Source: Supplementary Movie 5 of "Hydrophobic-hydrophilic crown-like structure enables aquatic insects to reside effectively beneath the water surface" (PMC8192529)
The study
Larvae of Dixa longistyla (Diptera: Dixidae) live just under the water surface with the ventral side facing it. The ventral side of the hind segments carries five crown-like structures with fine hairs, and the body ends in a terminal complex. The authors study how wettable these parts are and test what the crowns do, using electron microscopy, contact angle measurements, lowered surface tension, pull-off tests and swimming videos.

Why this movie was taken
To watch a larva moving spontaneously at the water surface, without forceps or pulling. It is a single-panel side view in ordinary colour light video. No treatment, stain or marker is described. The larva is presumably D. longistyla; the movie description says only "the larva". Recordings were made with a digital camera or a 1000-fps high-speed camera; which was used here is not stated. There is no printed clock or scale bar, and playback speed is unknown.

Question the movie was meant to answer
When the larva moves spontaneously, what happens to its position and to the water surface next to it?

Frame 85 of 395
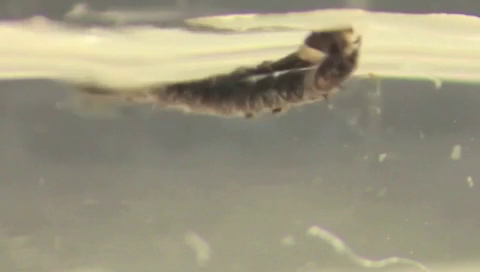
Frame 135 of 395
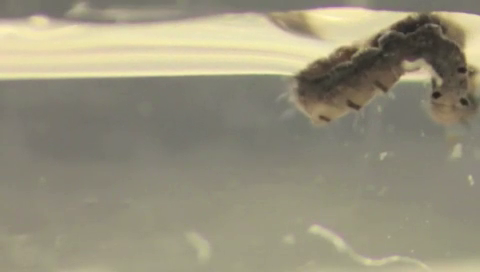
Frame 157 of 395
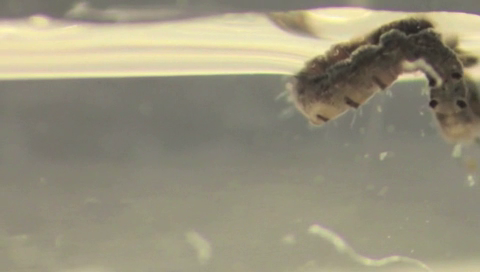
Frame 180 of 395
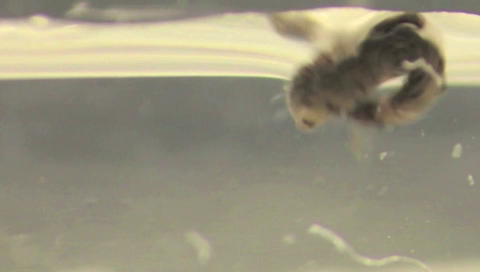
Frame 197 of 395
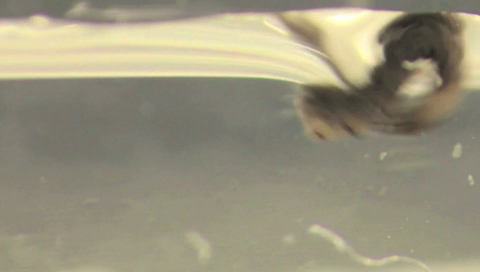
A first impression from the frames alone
A scalloped contact edge with segmentally repeated lobes suggests the film is pinned at discrete crowns. Seen: a pale edge with about five lobes runs between trunk and mirror image. Lobes recur at roughly the spacing of the combs, are mirrored on the other side, and stay put while the front body rolls and opens. Inference: the five crowns hold the contact line at separate points, so support is distributed along the segments. Their hairs are not resolved, and plain segment bulges could give a similar outline.

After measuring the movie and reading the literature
Scalloped larval edge probably outlines known surface-attachment crowns
In one larva at one moment, the edge where a midge larva meets the water surface looks wavy, most likely because we see the outlines of the five crowns the paper already describes, and its later appearances in the film are slow-motion and zoomed replays.

A meniscus midge larva hangs beneath the water film by five fringed crowns. The first reader saw a scalloped edge where the trunk meets the film and inferred that each crown pins it separately. The tests that would decide this, single-crown wetting or a crown-less larva in the same view, cannot be run here: Movie 8 shows the crown-less species only from above.

The edge is there, in one event of one larva. In frames 135-157 a pale line with four clear lobes and one faint lobe separates the trunk from what looks like its reflection. Hand-placed apices are 41, 42, 42 and 53 px apart in the enlarged copy, against 44 and 46 px for the combs: about one lobe per segment, except the wider anterior one. The trunk edge holds to about 2 px while the front body changes pose, though it was still settling at frame 133. A finer method gave 0.5 px, but the two disagree, so I keep the wider figure.

The recurrence is not real. Frames 158-277 replay about frames 123-138 at one-eighth speed, and frames 278-395 repeat that enlarged 1.4 times, with 15 of 15 sampled frames in order for each.

From above, the crowns are rounded plates whose row has a scalloped margin, also in a bent larva. Side-on at rest the edge is flat to about 0.33 px in 5 of 5 frames. The simplest account is that the turned trunk exposes the crown margins obliquely; that geometry is inferred. Ordinary segment bulges remain a serious rival: crowns are themselves one per segment, the detached back in Movie 6 is bumpy without matching five crowns, and lobes can be assigned to crowns only within one segment.

So the edge does not demonstrate pinning. Attachment at the crowns is supported elsewhere in the paper: attached rims light up in Movie 3 (Fig. 4a), and the film is pulled down and held at the crowns in Movies 6 and 7 (Fig. 5a,b). Two results limit the stronger version. Re-attachment in Movie 3 came in two main steps, not five, and the film in Movie 6 spans the gaps between crowns.

The result is ordinary: probably an oblique view of structures the authors already describe, with their interpretation attached. That the crowned face may be dorsal is recalled from keys and untested.

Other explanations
1. Plain segment bulges of the bent trunk, about 25%. For: lobes share the segment period; the detached, submerged back in Movie 6 is still bumpy, residual SD 2.8 px; a faint lobe near the rearmost comb. Against: a distinct pale rim, mostly on the hind trunk. Crowns are segmental, so spacing cannot separate this from the best account.
2. Film truly deformed and pinned crown by crown in this pose, about 10%. For: Movies 6 and 7 show the film dragged down and held at crowns under load. Against: no separate film depression is visible in this hold (by eye, not measured); the rest edge is flat; and under load in Movie 6 the dark film curtain runs continuously across the crowned trunk and its gaps, so even there the contact is not five isolated points.
3. Compression or replay as the cause of the lobes: rejected, because they are present in the real-time frames 135-157. Replay does explain the apparent recurrence.

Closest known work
PMC8192529 (opened, source) is the nearest: same claim that five separate crowns attach the larva, shown more directly by top views and pull-off tests. What is left as new is only a description of an oblique lobed outline in Movie 5, which adds no mechanism. PMC6684581 (opened in passages): larvae rest at the surface and larval mortality rises as surface tension falls; nothing on crowns in the passages read. PMC4200446 (not opened): checklist. Four searches gave no other paper on dixid crown contact.

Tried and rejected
First rest-edge trace jumped to a wrong boundary (peak-to-peak 24-46 px); replaced by a threshold crossing. Bump-finding on the Movie 6 outline gave 7 uneven peaks, not five, so it does not support a one-bump-per-crown count. Movie 3 bright area rose in two main steps (767 to 1239 at frame 375, 1298 to 1875 at frame 377), fewer than five, so single crown re-attachments were not resolved. Counting later windows as repeats: rejected. Movie 8 as side-view control: impossible, top view only. The claim of 0.5 px stillness was widened to about 2 px because two methods disagree. First script failed on an import.

